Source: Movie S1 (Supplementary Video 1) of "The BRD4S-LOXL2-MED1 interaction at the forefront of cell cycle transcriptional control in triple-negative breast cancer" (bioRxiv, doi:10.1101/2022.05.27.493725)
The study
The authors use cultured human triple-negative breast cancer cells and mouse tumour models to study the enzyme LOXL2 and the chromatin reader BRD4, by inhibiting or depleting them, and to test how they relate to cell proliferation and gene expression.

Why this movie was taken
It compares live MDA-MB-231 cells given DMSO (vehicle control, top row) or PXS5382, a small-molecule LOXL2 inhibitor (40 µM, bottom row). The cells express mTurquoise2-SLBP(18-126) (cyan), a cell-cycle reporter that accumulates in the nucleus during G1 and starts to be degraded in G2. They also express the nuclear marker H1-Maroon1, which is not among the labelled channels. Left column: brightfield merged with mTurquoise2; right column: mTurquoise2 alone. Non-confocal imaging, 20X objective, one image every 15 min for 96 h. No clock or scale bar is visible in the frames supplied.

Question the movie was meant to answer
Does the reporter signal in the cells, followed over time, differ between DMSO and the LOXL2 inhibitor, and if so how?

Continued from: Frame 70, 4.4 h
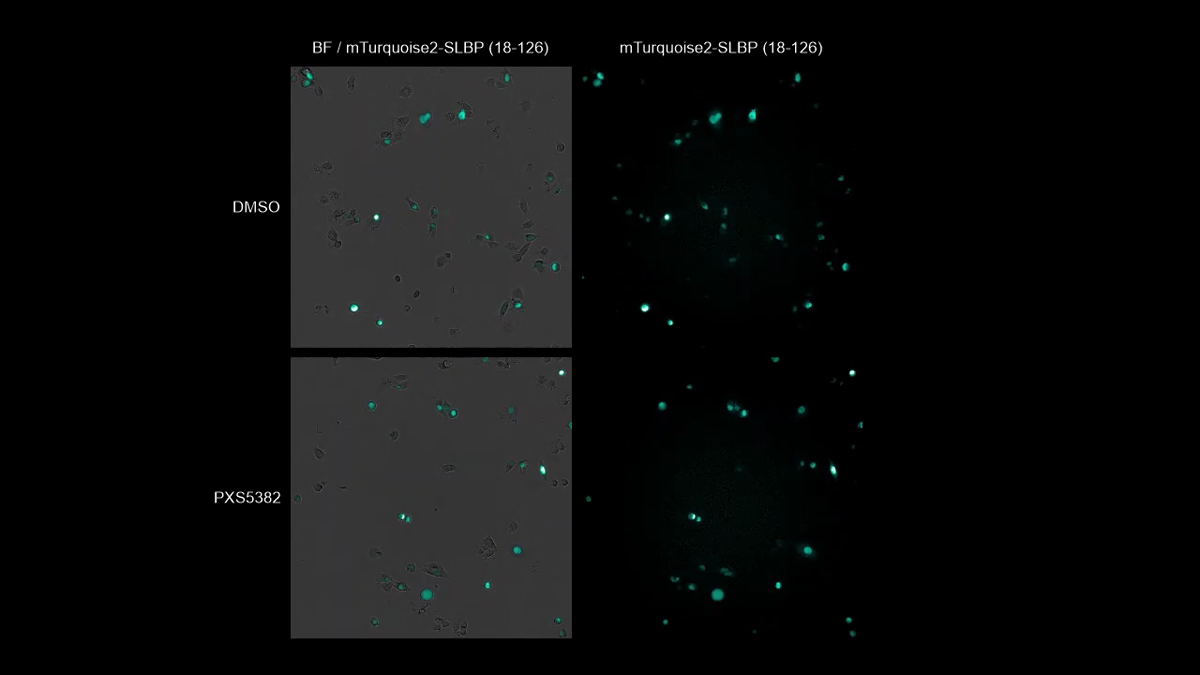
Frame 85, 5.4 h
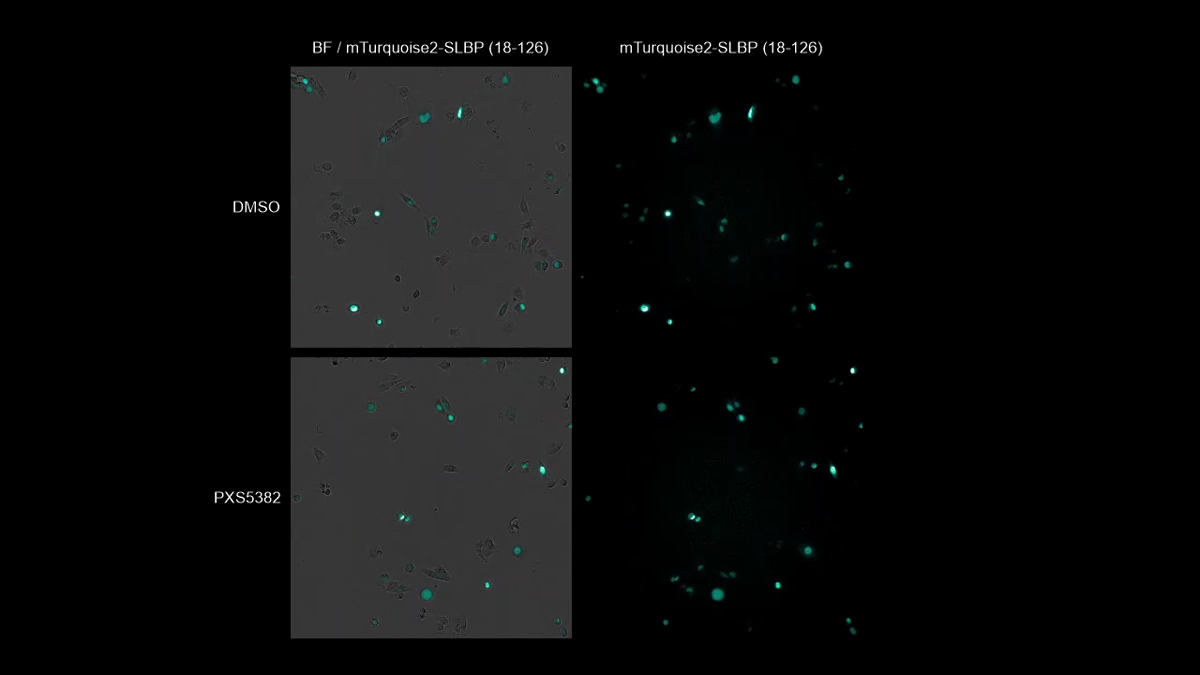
A second PXS5382-treated cell may be entering mitosis, while most other cells go on spreading. The former upper-left spindle stays rounded, and its compact reporter signal becomes a broader, dimmer, nearly even disc. That fits the SLBP fragment spreading through the cell after nuclear envelope breakdown better than the simple retraction suggested earlier, though defocus could mimic it. The large disc-like cell low in the field has not split after about an hour; this is still compatible with mitosis, but equally with a cell rounding up for another reason. In DMSO, the labelled cell at the upper right also becomes rounder and more diffuse, so such rounding is not drug-specific.

The bright DMSO cell near the top narrows progressively into an intense bar, probably a nucleus squeezed or turned edge-on; a metaphase plate is less likely, because soluble reporter should fill the cytoplasm. Lower down, two central DMSO nuclei draw together, and spindle-shaped cells lengthen in both conditions. No sustained treatment difference is evident.

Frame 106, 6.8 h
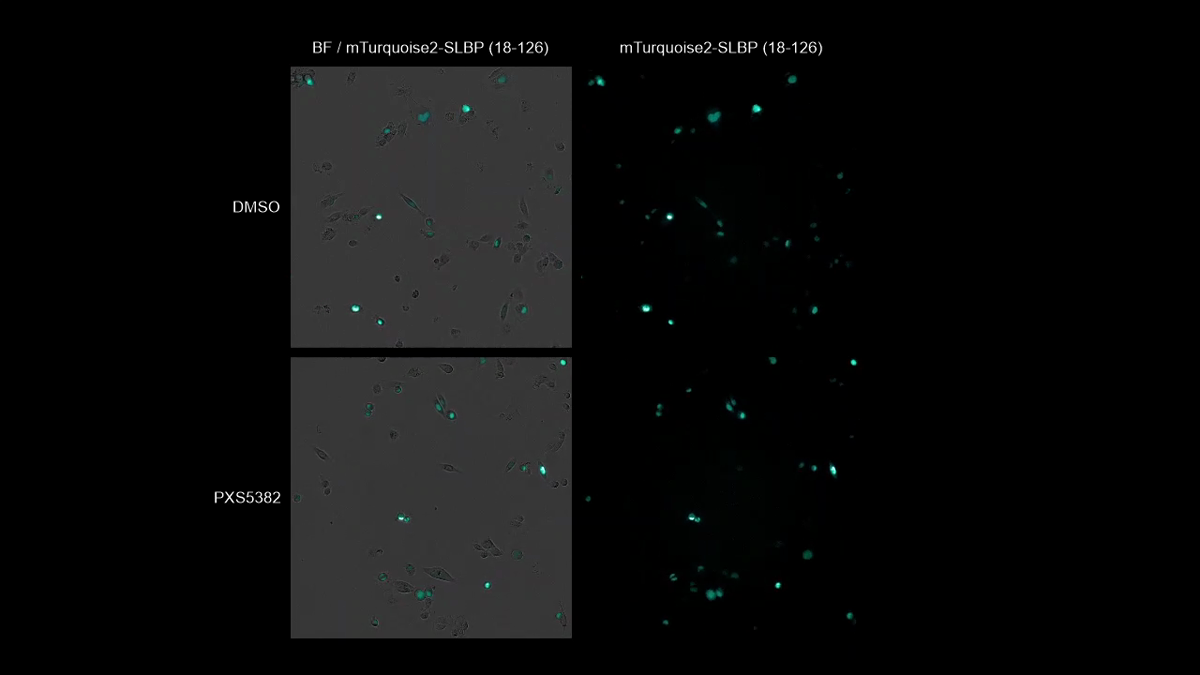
At least one PXS5382-treated cell now completes division, so LOXL2 inhibition has not stopped mitotic exit this early. The rounded upper-left cell stays a disc until about 5.7 h, then resolves by 6.1–6.3 h into two small labelled bodies that remain separate. This supports the mitosis reading; the daughters inherit SLBP fragment that escaped G2 destruction.

The large disc low in the field holds for nearly two hours, then abruptly becomes a lobed, branching patch by about 6.2 h and condenses into unequal rounded bodies. Abnormal, perhaps multipolar, division of a polyploid cell is likely, though fragmentation during death is possible. A third treated cell, to its upper right, becomes a broader, dimmer disc and may be entering mitosis.

In DMSO, a labelled cell near the right edge loses about four-fifths of its signal between 5.4 and 6.8 h. Its labelled area does not grow meanwhile, so this is the first good candidate for G2 proteasomal clearance rather than flattening. The intense bar broadens without dividing, favouring an edge-on nucleus. These few events do not separate the treatments.

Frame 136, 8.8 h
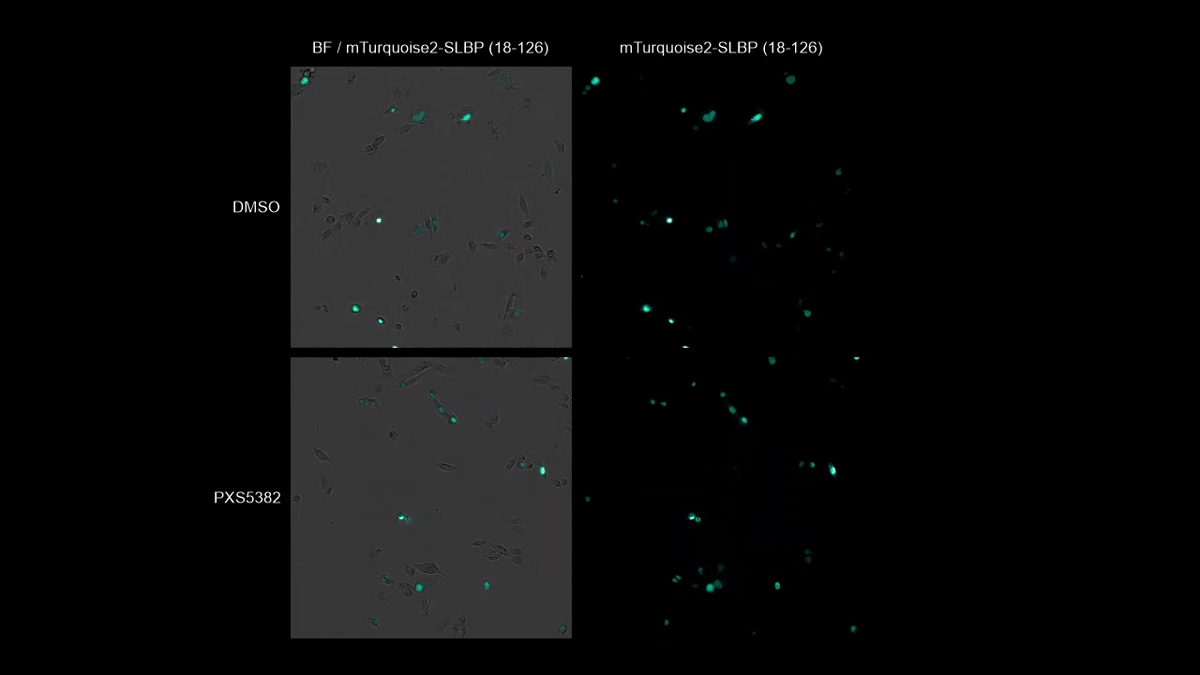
A second PXS5382-treated cell now completes what looks like a normal division, so the inhibitor still permits mitotic entry and exit this early. The third disc-like cell, at lower right, stays round and diffuse until just after 8 h, then gives way by 8.5 h to two small, faint bodies that persist. Dividing the remaining SLBP fragment between daughters, and some further loss, could account for their dimness. The earlier upper-left daughters move apart while retaining reporter, supporting a completed division. The former three-bodied cluster opens into a chain, now clearly favouring separate cells.

The large cell low in the treated field, which had broken into a branching shape, settles into two large labelled bodies. They overlap near 8 h and are separate again by 8.8 h, both smooth and intact, so division of an oversized, perhaps polyploid, cell now fits better than fragmentation in death.

In DMSO, a labelled cell at lower right loses about a quarter of its signal over two hours but stays well labelled; this is at most the start of clearance, and flattening could contribute. The central DMSO spindle abruptly retracts after 8.2 h and its nucleus rejoins its neighbours, probably through rear-end contraction or lost front adhesion. No population-wide treatment difference is evident.

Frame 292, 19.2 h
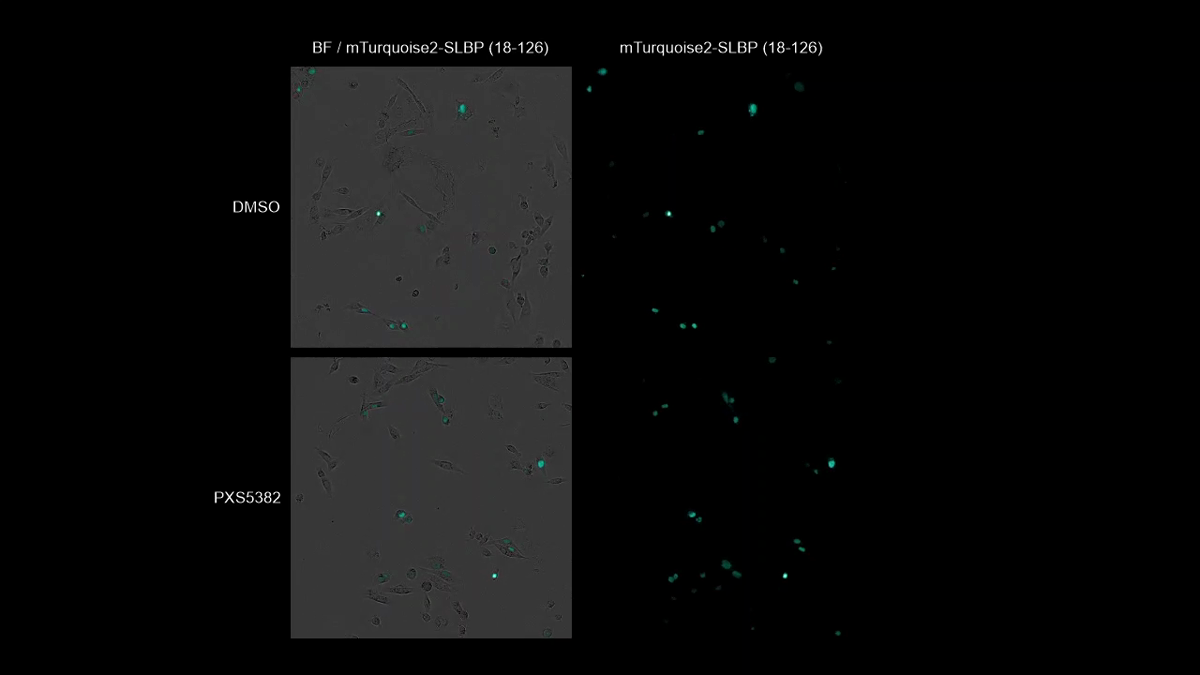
Individual cells now move through more of the reporter cycle. In DMSO, the large bilobed nucleus near the top loses its SLBP fragment between about 15 and 18 h, while the smaller nucleus beside it stays labelled. That contrast argues against bleaching and fits proteasomal clearance at G2 entry; the labelled cell at lower right follows a similar course. A bright lower-left DMSO cell rounds into an even disc by 9.6 h and becomes two similar, adjacent nuclei by 10.4 h, so untreated cells too carry some reporter through mitosis into their daughters. At about 18 h one of these sisters crawls over to the compact neighbour.

Under PXS5382, the two faint bodies at lower right, probably the daughters from about 8.5 h, are brighter by 19.2 h, consistent with refilling in G1. The two bodies from the irregular division persist as large, separate nuclei, so that cell survived it. A left-edge treated cell loses its weak signal.

Total reporter signal has fallen to about a third of its starting value in both fields, with similar numbers of labelled cells left. Clearance, and perhaps some bleaching, dims both populations alike, so slower cycling under the inhibitor is not yet shown.

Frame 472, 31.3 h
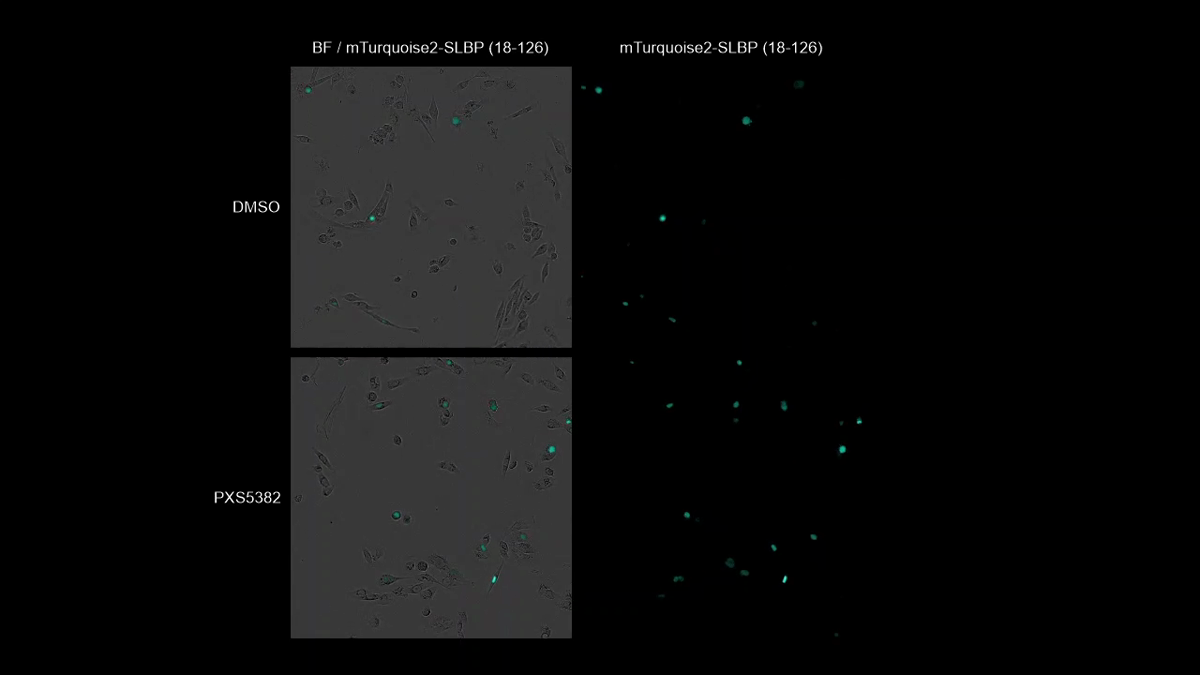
The two populations begin to diverge: more DMSO cells lose the SLBP fragment without refilling visibly, while more PXS5382-treated cells stay labelled. Labelled DMSO nuclei drop by nearly half from 19.2 h, to about 9, while the treated field keeps about 17. In the central DMSO pair, one nucleus fades by about 27 h and the other is barely visible by 31.3 h; most weakly labelled nuclei toward the right also go dark. Staggered loss while neighbours stay bright fits proteasomal clearance as each cell enters G2.

Under PXS5382, the probable lower-right daughters separate and remain labelled, roughly 23 h after their apparent division, and the upper-left pair also keeps its signal as one cell migrates away. This suggests a longer G1 or S phase, perhaps because LOXL2 inhibition weakens expression of cell-cycle genes. But the two weakly labelled nuclei beside the bright right-hand cell fade, the second by about 29 h, so clearance probably still works, and some DMSO cells also stay bright. A bright treated cell comes in over the right edge at about 24 h, so migration adds to the treated count. Unequal transgene expression and few cells keep the difference provisional. The intensely labelled treated cell elongates into a spindle, so it remains able to spread.

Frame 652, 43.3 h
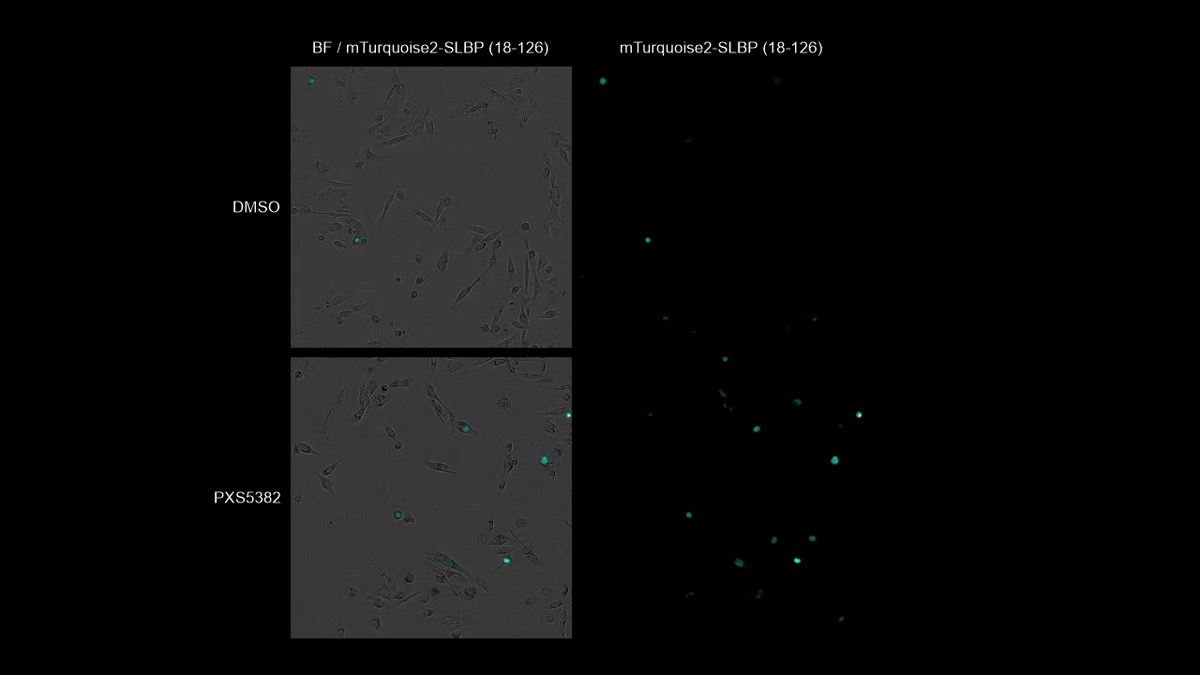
DMSO cells keep clearing the SLBP fragment, while many PXS5382-treated cells hold it: about 4 DMSO nuclei are visibly labelled, against about 15 treated ones. The bright DMSO nucleus near the top, which stayed labelled when its neighbour cleared, dims from about 34 h and is gone by 37 h. Loss over a few hours beside persistently bright cells fits proteasomal destruction at G2 entry. The two lower-left nuclei also fade until one faint signal remains. Under PXS5382, the two brightest cells at the right and the lower spindle stay labelled; the spindle keeps its reporter as its nucleus reorients. These cells are probably delayed before G2, although fluorescence cannot say whether in G1 or S.

The upper-left treated nucleus holds its signal until about 40 h, then loses three-quarters of it in four hours, about as fast as DMSO nuclei clear. The destruction step therefore seems intact under the inhibitor; what differs is probably how late a cell reaches it. Two compact DMSO cells also remain bright and may be arrested. Few DMSO cells visibly refill, as daughters in G1 should, so reporter silencing or dilution could exaggerate the difference, as could unequal starting expression.

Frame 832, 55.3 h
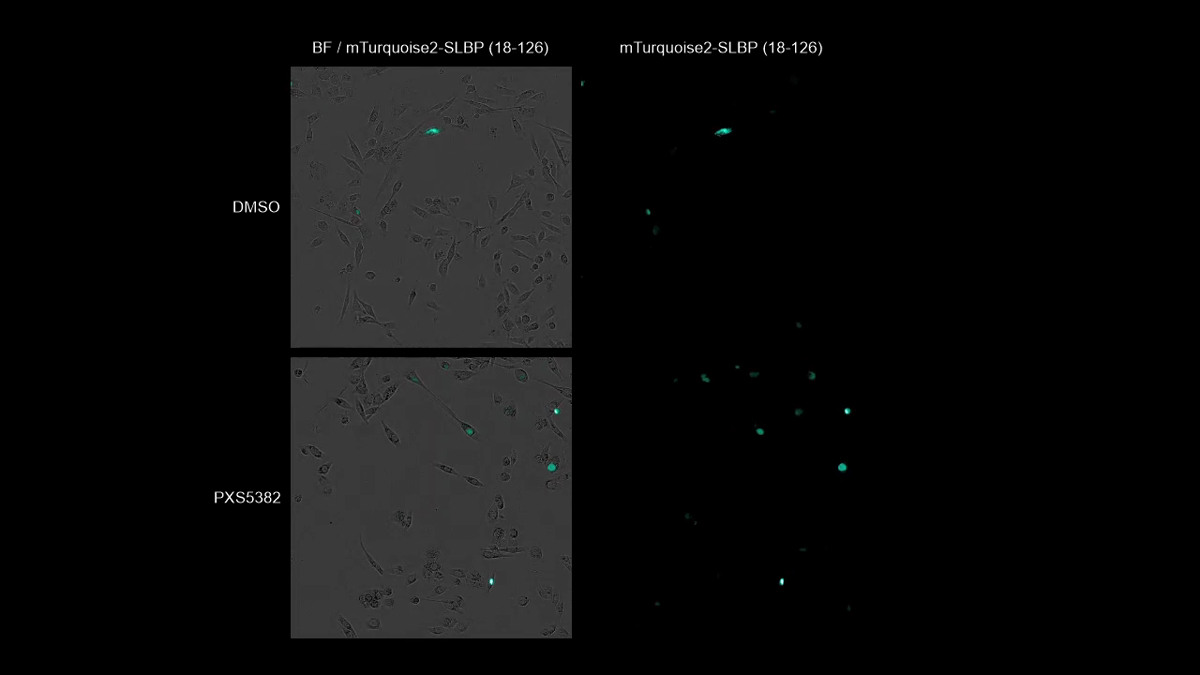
DMSO cells are now cycling through both halves of the reporter programme, and several PXS5382-treated cells clear theirs late. A barely labelled DMSO spindle near the top brightens steadily over 12 h, the clearest refilling yet in DMSO. This fits new SLBP-fragment synthesis in G1, so the promoter is not silenced in every dark cell. A faint, larger nucleus beside the remaining compact cell also begins to fill after about 52 h. The compact upper-left DMSO cell changes shape and puts out a small labelled side body near 44 h while a labelled neighbour comes in over the left edge. It then dims and is dark by 48 h; late clearance fits, but its odd shape also allows cell death. The other compact cell dims more slowly.

Under PXS5382, nuclei in the lower half fade over several hours, compatible with delayed G2 clearance. The large one there instead rounds by 47.3 h, stays a bright disc until 48.5 h and is gone by 48.9 h. It leaves a granular ghost and no daughters, so lysis fits better than mitosis. The two brightest right-hand cells and the lower spindle remain filled, while weakly labelled nuclei appear near the top, by filling or migration. LOXL2 inhibition thus probably slows progression, with some cells stalled, rather than blocking all. Cells also become more crowded in both fields.

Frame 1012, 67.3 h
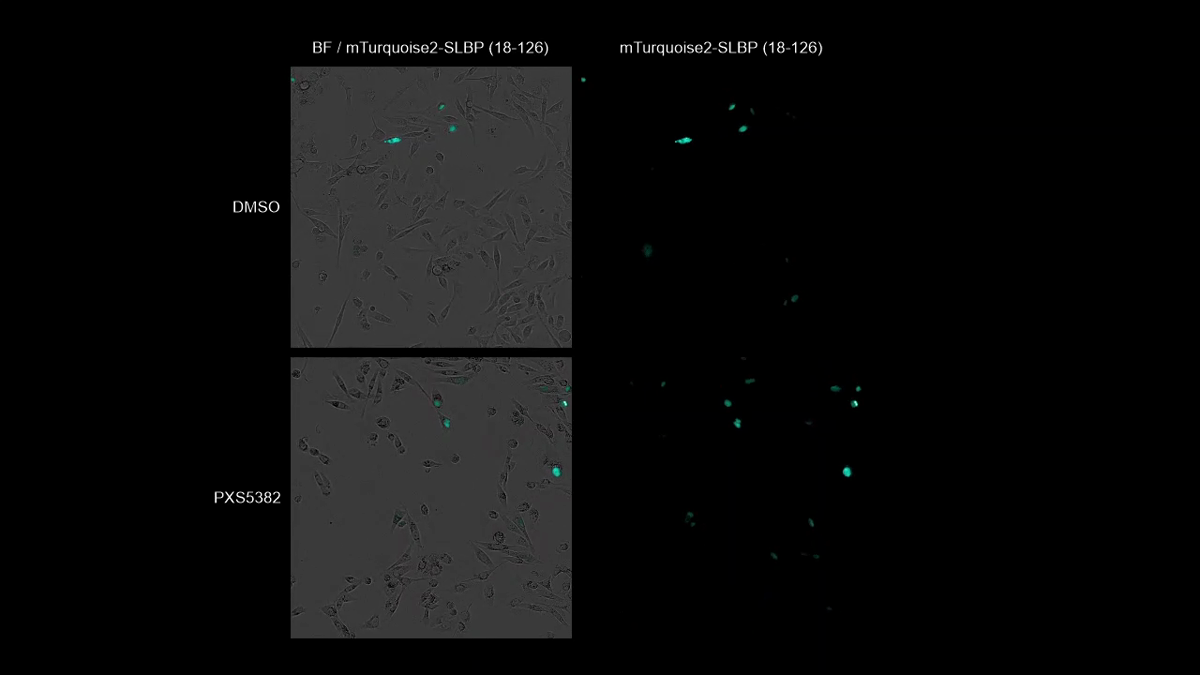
DMSO cells keep moving in and out of the reporter-positive phase, while a larger share of PXS5382-treated cells stays labelled. Near the top in DMSO, a faint nucleus brightens steadily from about 59 h, as expected of a G1 cell making new SLBP fragment. The small left-hand nucleus, labelled for more than two days, shrinks to a speck from about 62 h and is gone by 65.3 h; late G2 clearance or death of a compact cell are both possible. The larger nucleus near it has filled and stays weakly labelled. The bright DMSO spindle stretches until 64.3 h, then its signal parts: one end contracts into an intense compact body by 65.3 h and extends again, while a dimmer nucleus stays at its former far end. Division is possible, but no rounding came first, so retraction uncovering a neighbour is likelier.

Under PXS5382, the two brightest right-hand cells remain filled, and the larger gains roughly a third in total signal, so it is still making reporter rather than merely keeping it. The lower spindle reaches the bottom edge and leaves the view still bright, so it crawled away rather than cleared. Two upper labelled cells draw together, so motility persists. Both fields have filled in by about threefold since the start, so crowding does not yet show faster proliferation in DMSO, and the DMSO spindle's prolonged signal shows that retention is not drug-specific.

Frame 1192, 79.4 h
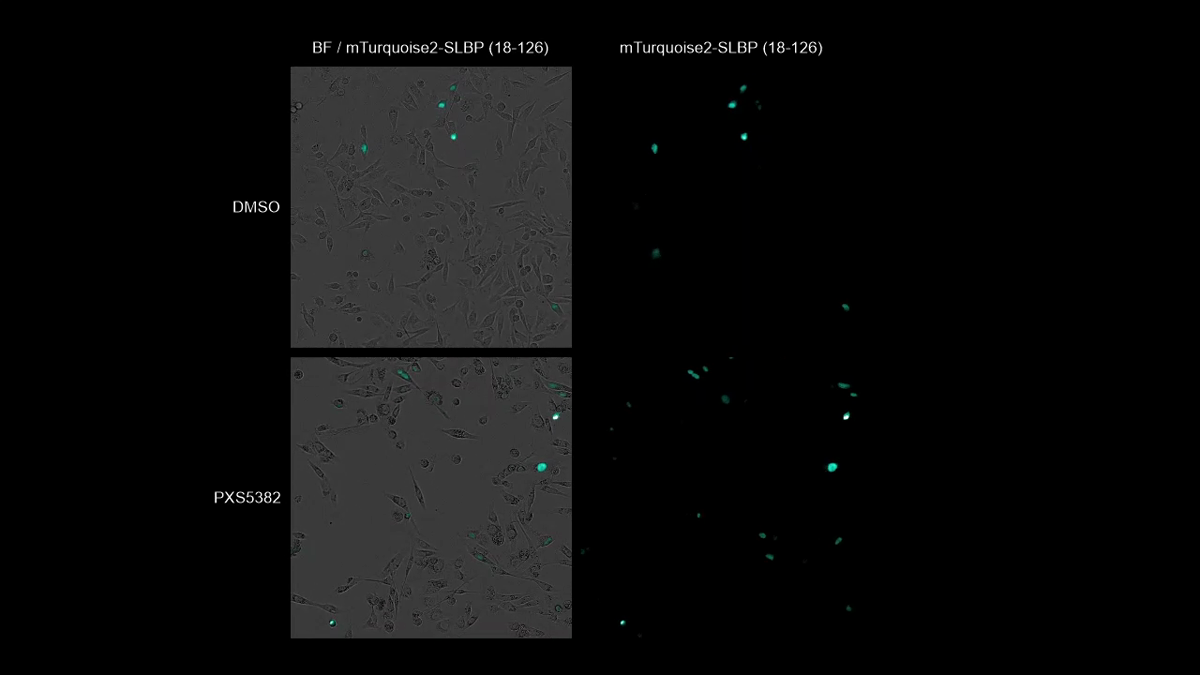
PXS5382-treated cells still hold the SLBP fragment more often than DMSO cells. By 79.4 h about twice as many treated nuclei are labelled. Cells cover roughly 55% of the DMSO field and 45% of the treated one; the treated field began slightly emptier, so this is only weak evidence of slower proliferation under the inhibitor. The two brightest right-hand treated cells have not cleared their signal, and the larger keeps gaining it, so it is probably stalled before G2 while still synthesising reporter.

Clearance still occurs under treatment: the larger lower-central nucleus holds until about 72 h, then fades over six or seven hours as its cell rounds up, while its smaller neighbour stays labelled. That is slower than most DMSO losses, though shape change could contribute. Near the top, a two-lobed labelled nucleus migrates past its rounder neighbour and keeps both lobes together for 12 h, suggesting a bilobed or binucleate cell rather than separating daughters. The neighbour dims and broadens. A labelled cell at the bottom edge becomes small and intense, probably by rounding up, filling, or both.

In DMSO, the two upper nuclei brighten, fitting G1 filling, though compaction may help. The long-lived spindle shortens, then dims, possibly starting late clearance.

